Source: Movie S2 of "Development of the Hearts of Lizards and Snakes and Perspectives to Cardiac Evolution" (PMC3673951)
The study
The authors follow the growth and shape of the heart compartments in embryos of the corn snake (Pantherophis guttatus) and of several lizards, mainly with 3D reconstructions of stained sections, and compare them with other vertebrates.

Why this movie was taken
To add views of the living, beating heart to the reconstructions from fixed tissue, with emphasis on the systemic inflow to the heart and on chamber contractions. It shows a corn snake embryo 10 days after egg laying (of about 60 days of incubation, eggs kept at 29°C), with the heart seen ventrally. It is a single panel in ordinary colour; no stain, fluorescent marker or experimental treatment is stated. Labels in the first frame mark the right atrium (left side of the image), left atrium, ventricle and mot (myocardial outflow tract); they are absent in the last frame. There is no clock or scale bar, and the frame rate and temperature during filming are not stated.

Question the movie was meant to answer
How do the visible parts of the heart move during each beat, and how are their contractions related in time?

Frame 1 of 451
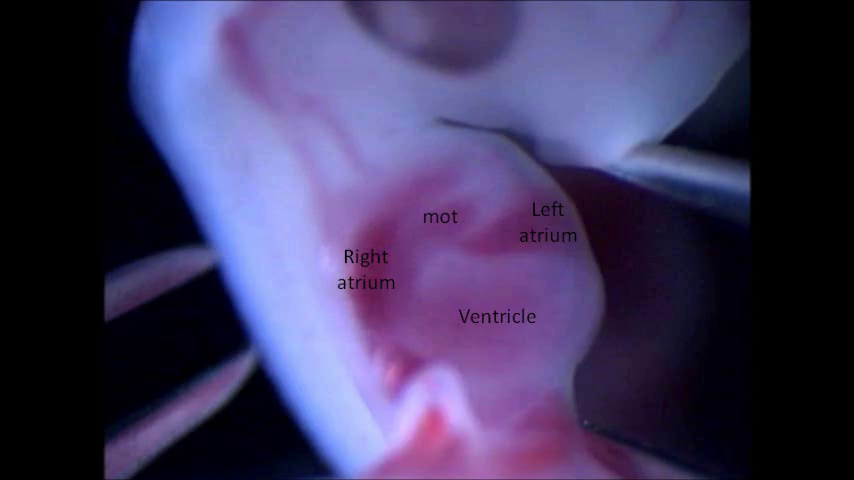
This corn snake embryo, about a sixth of the way through incubation, already depends on a beating heart, seen ventrally through a translucent body wall between the head, with its eye, and the trunk. The right and left atria flank the myocardial outflow tract (mot), and the single large ventricle lies tailward of them. In ectothermic vertebrate hearts generally, systemic venous blood passes through the sinus venosus into the right atrium. Excitation spreads from the sinus venosus through the atria, slows at the atrioventricular canal, then activates the ventricle and finally the outflow tract. The embryonic outflow muscle contracts slowly and late, which is thought to limit backflow before valves mature. The movie asks whether the visible chambers follow that order.

Haemoglobin gives the contrast, so a chamber darkens as it fills and pales as it empties. Here both atria hold dense blood, while the ventricle is paler and more evenly tinted, probably because its blood is spread among developing trabeculae beneath a thicker wall. The outflow tract is pale in its middle, with blood-rich tissue alongside. The atria are therefore at least partly filled, perhaps before their contraction, but one still frame cannot fix the phase of the beat or show that any wall is moving.

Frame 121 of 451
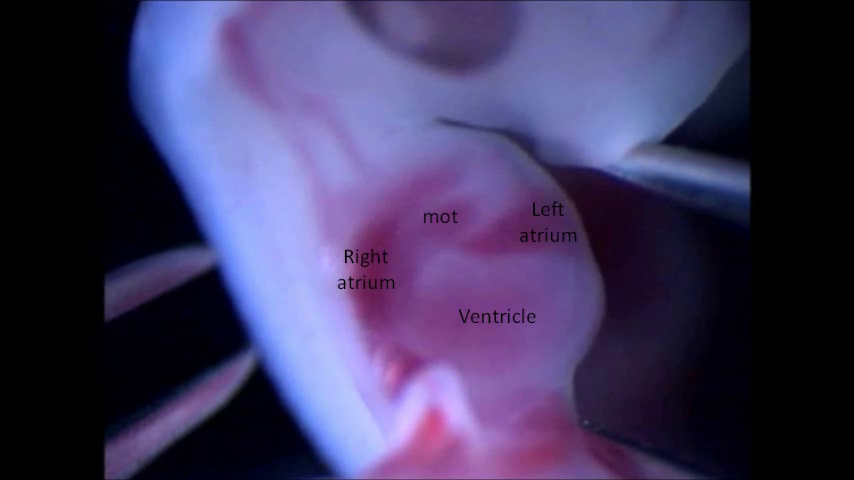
The heart shows no contraction over this interval because the labelled opening picture is held as a still. Both atria keep the same dense blood content and outline, the ventricle neither pales nor narrows, and the outflow tract keeps its pale middle. The vessels in the neck and the body wall over the heart hold exactly the same position too.

This says nothing about physiology. Successive frames differ only by slight compression noise that dies away, without the camera noise or drift that a living embryo would show even between beats. A long diastolic pause, as in a chilled ectotherm embryo whose pacemaker cells depolarise slowly, or cardiac arrest would have left that noise in place, so neither explains the stillness.

The interval therefore gives no heart rate and no order of activation. It does give a fixed reference, with both atria blood-filled, against which later filling and emptying can be judged.

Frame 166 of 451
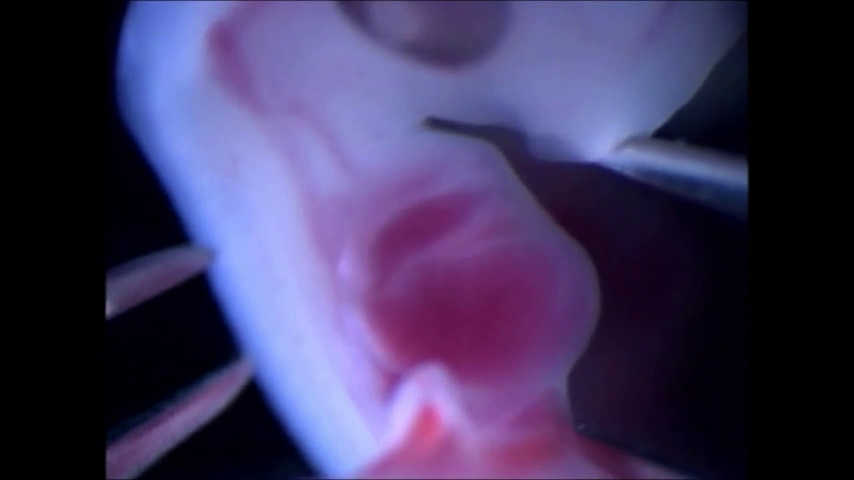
The atria have contracted and filled the ventricle: both dense atrial blood pools are nearly gone, while the ventricle has become dark and widened toward the right atrium's former place. Right and left atria empty within the same short step, so any lag between them is unresolved. This fits excitation reaching both atria almost together, while delay at the atrioventricular canal keeps the ventricle relaxed enough to receive their blood.

Just before this, the blood-rich patch at the tailward end of the right atrium shrinks while that atrium becomes denser and rounder. This is probably systemic inflow, perhaps sinus venosus contraction, topping up the atrium, though tissue movement could also hide the patch.

The outflow tract now holds dense blood too. It is probably relaxed and filling, either passively through an open ventricular outlet or as ejection starts. The earlier stillness now looks like a held opening picture, with the atria caught near full, before contraction.

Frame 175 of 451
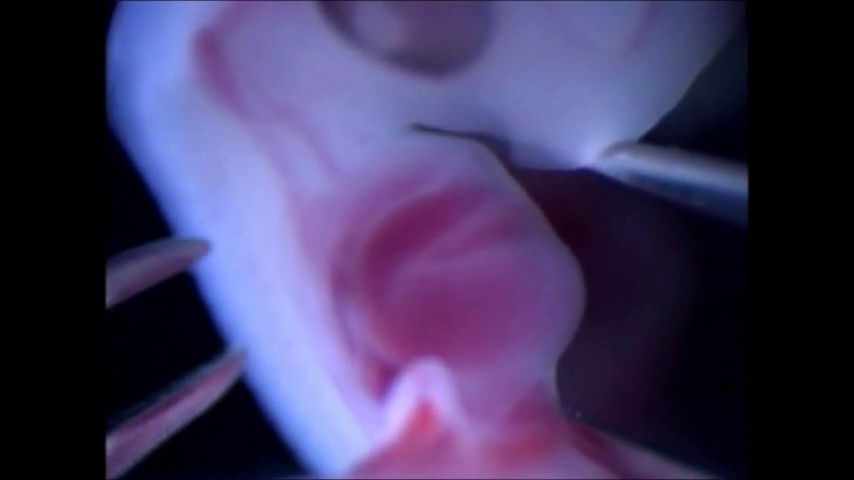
The ventricle reaches its fullest state and then begins ejecting into the outflow tract. Its blood pool stays dense through about frame 171, then pales quickly from frame 172 and has lost about half of its gained tint by 175. The outline changes much less, as expected if the trabecular meshwork squeezes blood from many small spaces. The outflow tract gains blood until about frame 169, while the ventricle is still full, and stays dense as the ventricle starts to pale. It has not yet visibly emptied, which fits late activation of outflow muscle. Some of its filling therefore comes before visible ejection.

Meanwhile the right atrium has begun to relax and refill: the pale, collapsed tissue beside the ventricle gives way to a faint blood-tinted band late in the interval, after ventricular paling is under way. Atrial filling thus overlaps ventricular systole, perhaps helped by the shrinking ventricle lowering pericardial pressure. The blood-rich patch at the right atrium's tailward end also returns, strengthening its reading as systemic inflow, though tissue movement could still uncover it. Left atrial refilling is not clear yet.

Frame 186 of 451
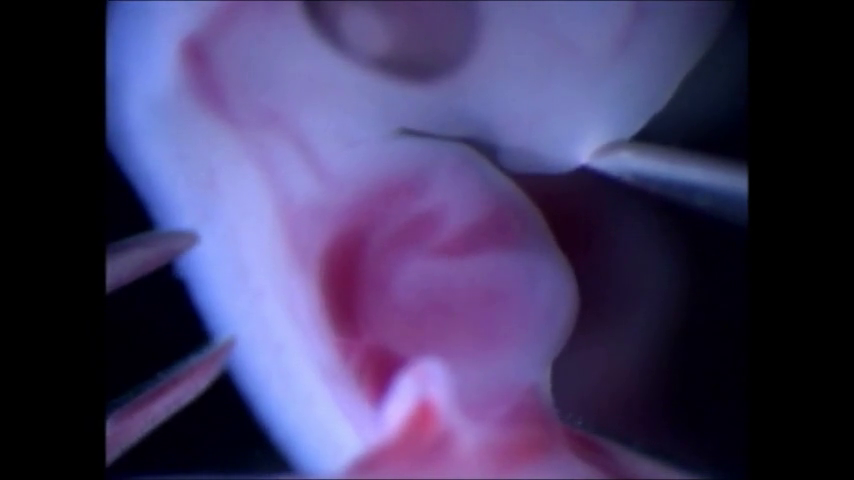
The outflow tract now appears to be contracting and emptying, the last step of the beat, while both atria refill. Its dense blood column thins and pales from about mid-interval, after most of the ventricular paling. The ventricle keeps a faint tint and its bed shrinks away from the right atrium, consistent with late systole. This supports late activation of outflow muscle, whose slow squeeze probably pushes blood onward and limits backflow before valves mature.

The right atrium fills steadily, its faint band becoming a dense, broad pool where the ventricle had encroached. The blood-rich patch at its tailward end enlarges too, so systemic venous inflow probably fills the sinus venosus region and atrium together; ventricular retreat may also uncover both. Left atrial refilling, unclear before, now shows as a denser wedge beside the outflow tract, apparently later than on the right. That lag could reflect the smaller pulmonary return expected in an embryo, or the outflow tract overlapping it.

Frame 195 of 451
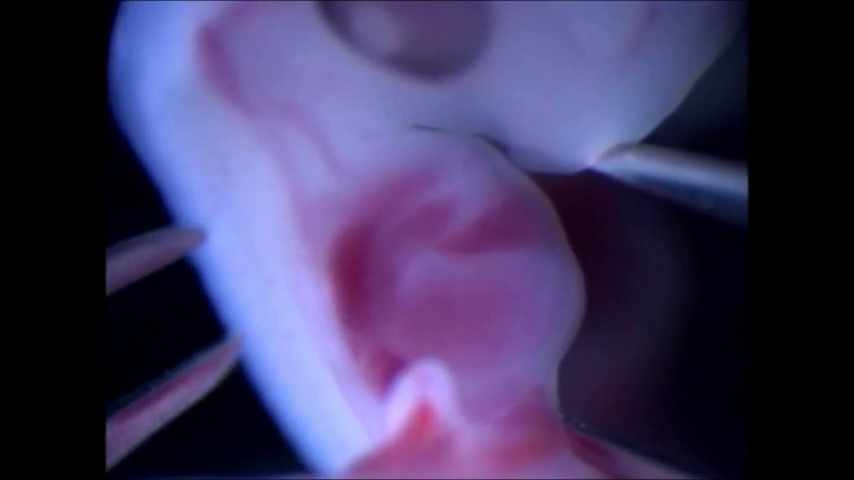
The heart is now in late filling, with the sinus venosus probably contracting just ahead of the atria. The blood-rich patch at the tailward end of the right atrium stays large until about frame 189, then shrinks and pales over the second half of the interval, while the right atrium stays dense. A similar pairing came before the last atrial emptying, so its return strengthens the reading as systemic venous blood being pushed into the right atrium. The patch is not yet gone, and the whole embryo drifts a little, so a shifting fold of body wall could still cover part of it.

The left atrium keeps filling too, its wedge beside the outflow tract becoming denser and broader. The ventricle, palest at the end of ejection, regains a faint tint, about a seventh of its full swing, while neither atrium empties. This suggests that its muscle has relaxed and a little blood is entering passively through the atrioventricular canal. Atrial contraction has not visibly begun. The outflow tract shows no new dense column, so no fresh ejection is evident.

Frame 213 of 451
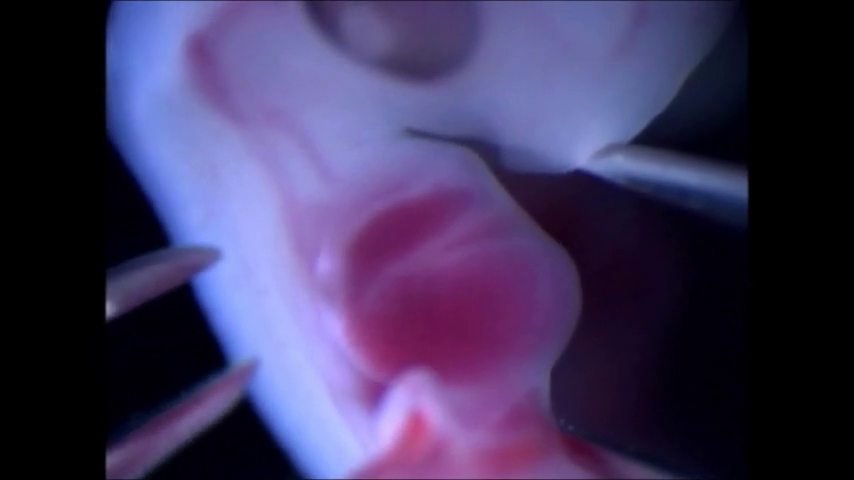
A second atrial contraction has now driven blood into the ventricle. Both atria stay dense at first, then pale together around mid-interval and soon look almost empty. The body wall over the left atrium flattens as that chamber collapses, and the ventricle darkens and widens into the right atrium's place. Any right-left lag remains unresolved. The blood-rich patch at the right atrium's tailward end had shrunk beforehand, so the sequence of sinus venosus, then atria, probably repeats, as expected if the pacemaker lies in the sinus.

The ventricle is still dense at the end, so its ejection is not yet visible. Atrioventricular delay would give it this time to fill. Yet the outflow tract already holds a broad, dense column, which began to form during atrial emptying. This favours some filling through an open ventricular outlet, although early ejection could contribute.

The same state was seen at frame 166, so one beat spans roughly 40 to 45 frames.

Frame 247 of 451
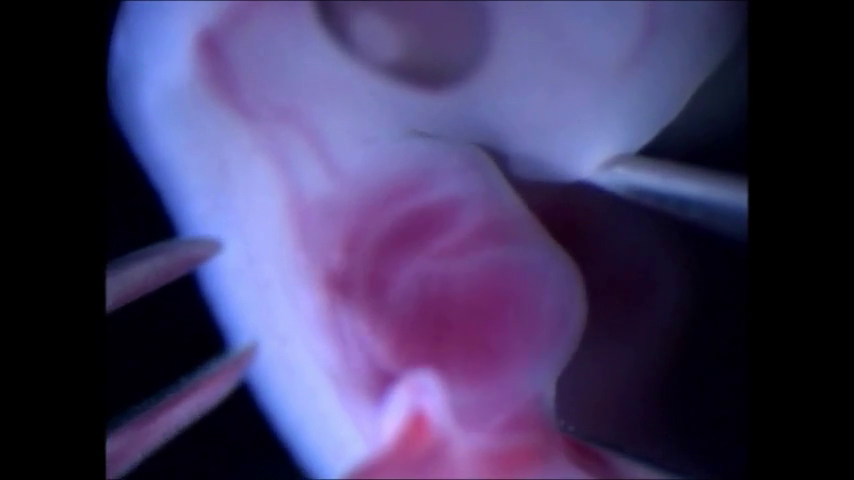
The heart has gone through nearly a full beat and is again emptying its atria into a relaxed ventricle. The ventricle ejects first, paling within about ten frames while the outflow tract stays dense; the outflow column then thins, again last to empty. Both atria refill during ventricular paling. The left wedge is clear by the time the right atrium is dense, so the earlier left-sided lag looks small at most.

The blood-rich patch at the right atrium's tailward end swells, then shrinks by frame 241 while the right atrium is still full. This third repeat makes sinus venosus contraction ahead of the atria more likely, although the patch's identity remains inferred.

By the end, both atria have paled and the ventricle is darkening. The outflow tract is already denser before the ventricle pales, favouring passive filling through an open outlet. Emptying is quick and filling slower; the beat still spans about 40 frames, suggesting a steady pacemaker.

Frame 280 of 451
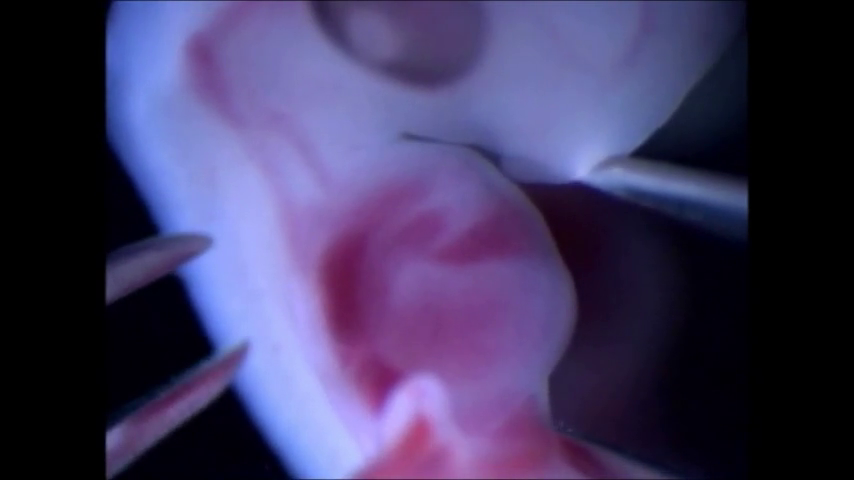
The heart completes another ejection and returns to late filling, with both atria full and not yet contracting. The ventricle is densest just after the atria empty, when the right atrium is a pale, collapsed fold. It stays dense through frame 258, then pales clearly by frame 263. That short plateau fits atrioventricular delay, though the start of force development is not visible. The outflow tract is already broad and dense before this paling, again favouring passive filling, and thins mostly between frames 263 and 275. Some blood remains along it, so emptying looks incomplete, unless atrial blood behind shows through.

The right atrium refills from about frame 263, overlapping ventricular ejection, and the left is clearly filling by frame 269. The tailward patch, probably the sinus venosus, swells with the right atrium and remains large, so its contraction is not yet evident. Meanwhile the ventricle regains some tint beside still-full atria, supporting passive filling before the next atrial kick.

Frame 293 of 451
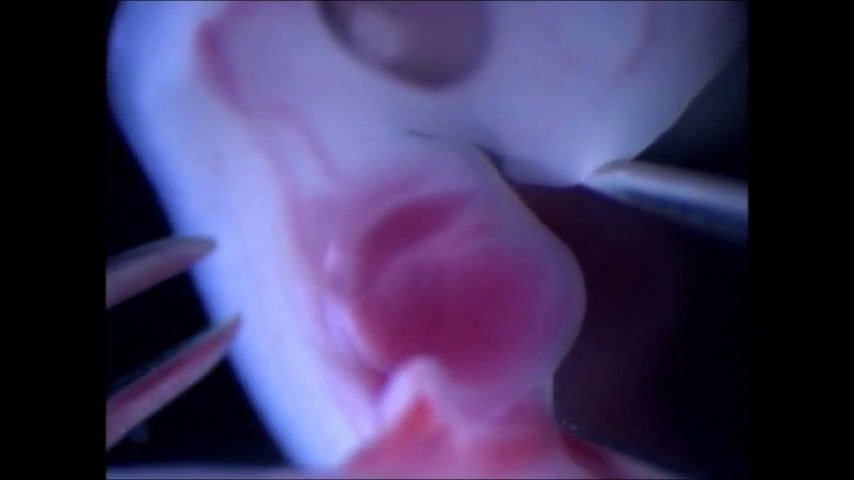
The sinus venosus, then both atria, contract again and load the relaxed ventricle. The presumed sinus patch, still large at frame 280, shrinks by about frame 284 while both atria stay full. The atria pale clearly only by frame 289. This fourth repeat, with a lag of about five frames, fits a wave starting at the venous pole, although a fold of body wall could still hide part of the patch.

Right and left atria then empty almost together, within about six frames. The right atrium ends as a pale, collapsed fold and the body wall over the left flattens. The ventricle darkens and widens as they empty, so this atrial kick adds clearly to the faint passive tint seen earlier.

The outflow tract turns dense from about frame 291, before any ventricular paling, again favouring filling through an open outlet. Three beats since frame 166 average about 42 frames, so the pacemaker remains steady.

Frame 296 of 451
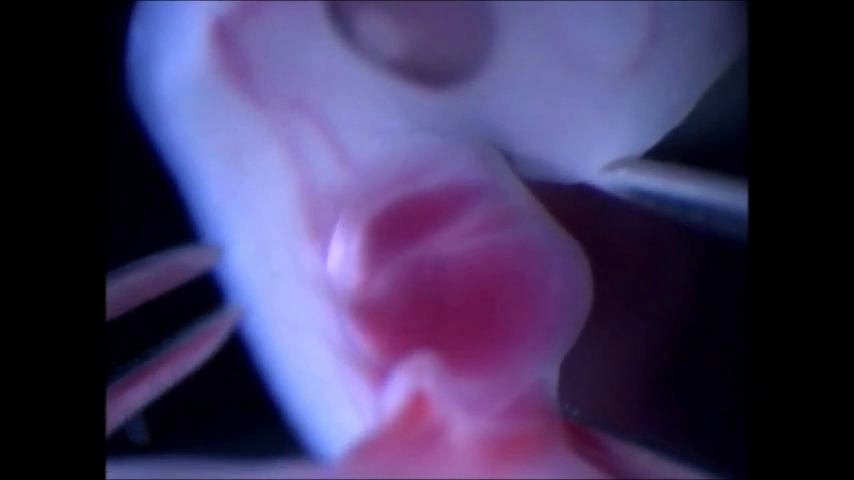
The heart is passing into the short pause between atrial emptying and visible ventricular ejection. Both atria stay collapsed, with no blood-dense pool returning on the right. The ventricle deepens slightly to its fullest tint by frame 296 and shows no paling, so it seems to be taking in the last of the atrial blood. As in the previous beat, this loaded state fits conduction delay at the atrioventricular canal plus the time ventricular muscle needs to build force. The ventricle could already be tensing without showing it, because tint reports blood content rather than pressure.

The outflow tract also grows denser and looks slightly fuller along its length, while the pale boundary between it and the ventricle becomes more distinct. Blood is therefore probably still entering a relaxed outflow tract, through an open outlet or from the arteries; a first, small part of ejection is less likely while the ventricle is still gaining tint. The whole embryo also drifts, so the slight reshaping of the body wall over the collapsed right atrium is not firm evidence of chamber movement.

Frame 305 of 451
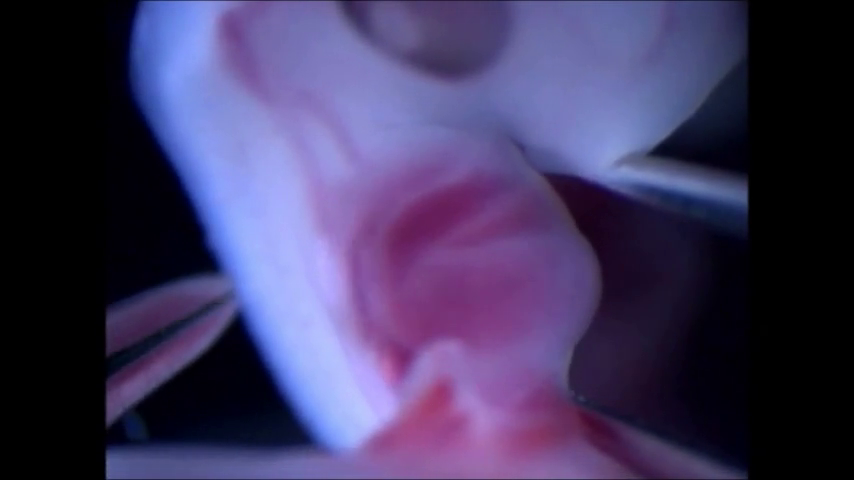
The ventricle is now ejecting, ending the pause seen at frame 296. Its blood pool is still dense at frame 299, pales clearly by 301 and continues to fade to 305, with the tailward part losing its deep tint while the outline shrinks little. Visible ejection thus starts about ten frames after the atria emptied, a lag that includes atrioventricular delay and the time needed to build force.

The outflow tract stays dense throughout this paling, so it receives ventricular blood before it empties. Its column looks slightly narrower by frame 305, perhaps the start of its own late contraction, but the closing forceps shift the embryo and make this uncertain.

The right atrium begins refilling as the ventricle ejects: its collapsed fold gives way to a faint blood-tinted band by 305. The presumed sinus patch returns slightly earlier, from about 301, consistent with venous blood collecting there before the atrium visibly fills. Left atrial refilling is not yet clear.

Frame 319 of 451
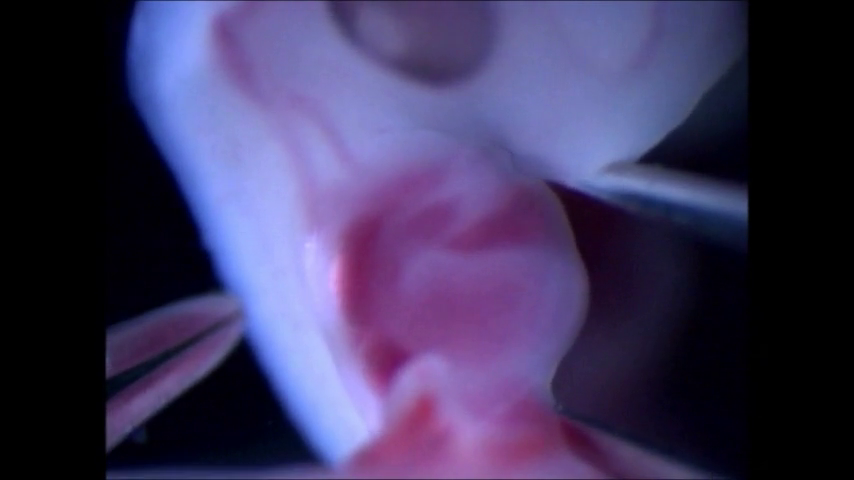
The outflow tract is now contracting and emptying while both atria refill, returning the heart to late filling. Its dense column fades from the start of the interval, is about half emptied by frame 308 and has largely thinned by about 315. The part nearest the ventricle pales most and some blood remains farther along, which hints at a squeeze travelling away from the ventricle, as reported for the chick embryo's outflow tract (PMC3402486), though embryo drift and blood behind it limit that reading. This makes the narrowing suspected at frame 305 more likely to be the start of real contraction.

The right atrium goes from a faint band to a dense pool by about frame 312, then broadens more slowly. The presumed sinus venosus patch enlarges with it and is still large at the end, so venous inflow is probably filling both and sinus contraction is not yet evident. The left atrial wedge becomes distinct slightly later, around 314 to 317, but the emptying outflow tract may simply unmask it. The ventricle finishes paling by about frame 311 and then regains a faint tint beside the still-full atria, again suggesting relaxation and some passive filling. This state resembles frame 280, so the rhythm is still near 40 frames per beat.

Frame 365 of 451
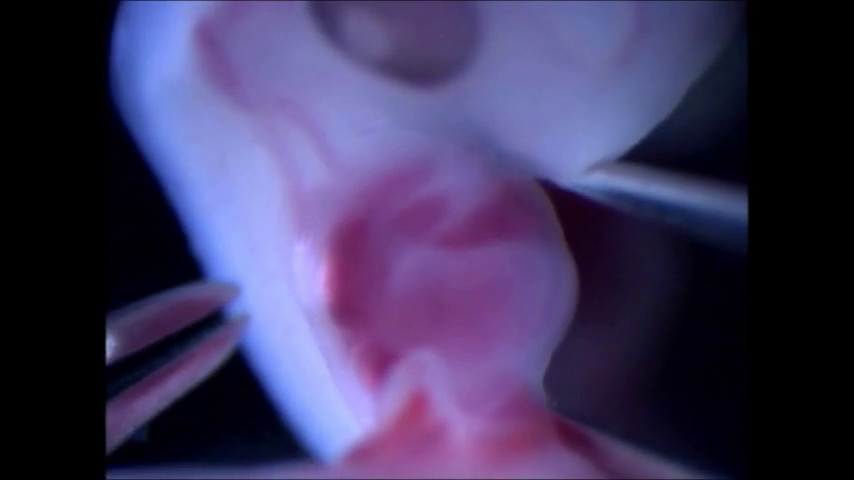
The heart completes another whole beat and is back in late filling, with both atria dense and the ventricle only faintly tinted. The presumed sinus venosus patch has shrunk by about frame 323 to 327 while both atria are still full, a fifth repeat that again fits contraction starting at the venous pole. Both atria have emptied by 334, loading the ventricle, which stays dark and broad until about 341, begins to pale by 342, is half emptied by 346 and is nearly empty by 350. This filled phase fits atrioventricular delay plus the time the muscle needs to build force.

The outflow tract is dense before the ventricle pales, still holds blood at 350, and thins by 357, again emptying last. At 350 the left atrial wedge is already tinted and its body wall rounded, while the right atrium shows only a faint rim. This weakens the left-sided filling lag suggested earlier, although outflow blood may overlap the wedge.

The beat still spans roughly 40 frames, so the pacemaker shows no clear change. By the end the sinus patch is still visible but starting to shrink while both atria are full, so its next contraction is probably just beginning.

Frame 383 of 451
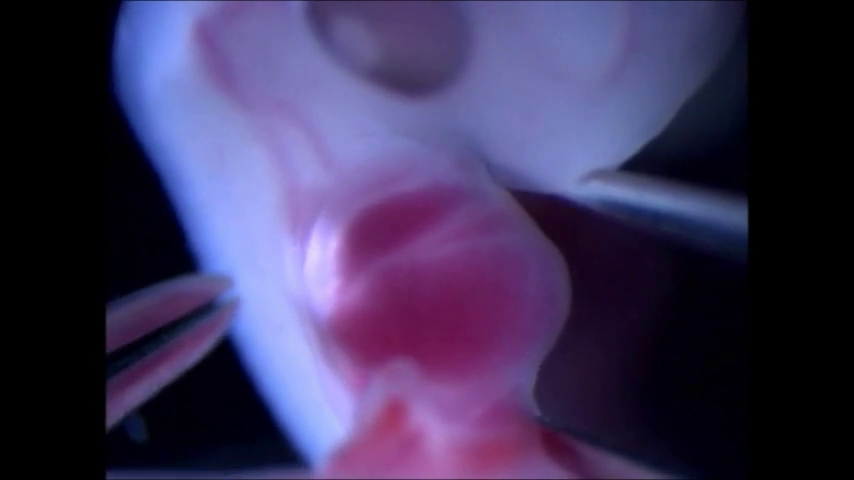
The sinus venosus and then both atria contract again, leaving the ventricle fully loaded and not yet visibly ejecting. The presumed sinus patch fades by frames 368 to 371 while both atria stay dense, a sixth repeat of this order. Both atria pale together at 374, and by 377 the right is a pale, collapsed fold. The short sinus-to-atrium lag and the unresolved right-left difference fit one wave spreading from the venous pole.

The ventricle darkens as the atria empty, then widens into the right atrium's place and is still dense at 383, as expected during atrioventricular delay and early force development.

The outflow tract becomes dense by 377 and broadens to 383 without ventricular paling, so both seem to fill together. An open outlet remains the likely route, but some reflux from the arteries into the relaxing tract is also possible, since the direction of flow is not visible.

Five beats since frame 166 average about 42 frames, so the pacemaker is still steady.

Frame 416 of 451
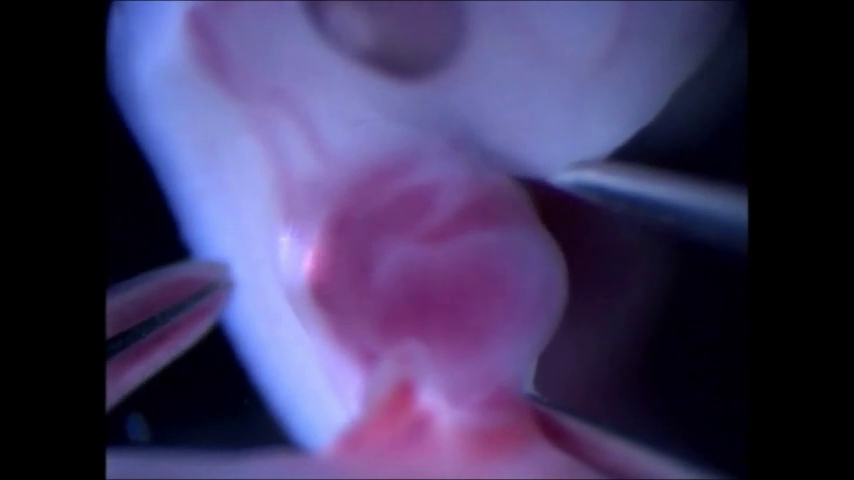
The heart completes another cycle, and at the end it is caught partway through the next atrial contraction. The ventricle begins to pale at about frame 384 to 385, has lost about half of its gained tint by 389 and is pale by 394, while the outflow tract still holds blood; the outflow tract then thins by 399, again emptying last.

The left atrial wedge is already well tinted at 394, when the right atrium is only a faint, narrow band, so the left-sided filling lag suggested earlier is not a consistent feature. The right atrium becomes dense by 399. The presumed sinus venosus patch, large through 405, has shrunk by 411 while both atria remain dense, a seventh repeat of that order.

By 416 both atria have paled together and the ventricle's centre has darkened. The right atrium is still broad, so its emptying is probably incomplete. The outflow tract is not yet dense, so its refilling probably follows the onset of atrial emptying. Atrial paling comes about 42 frames after the last, so the pacemaker remains steady.

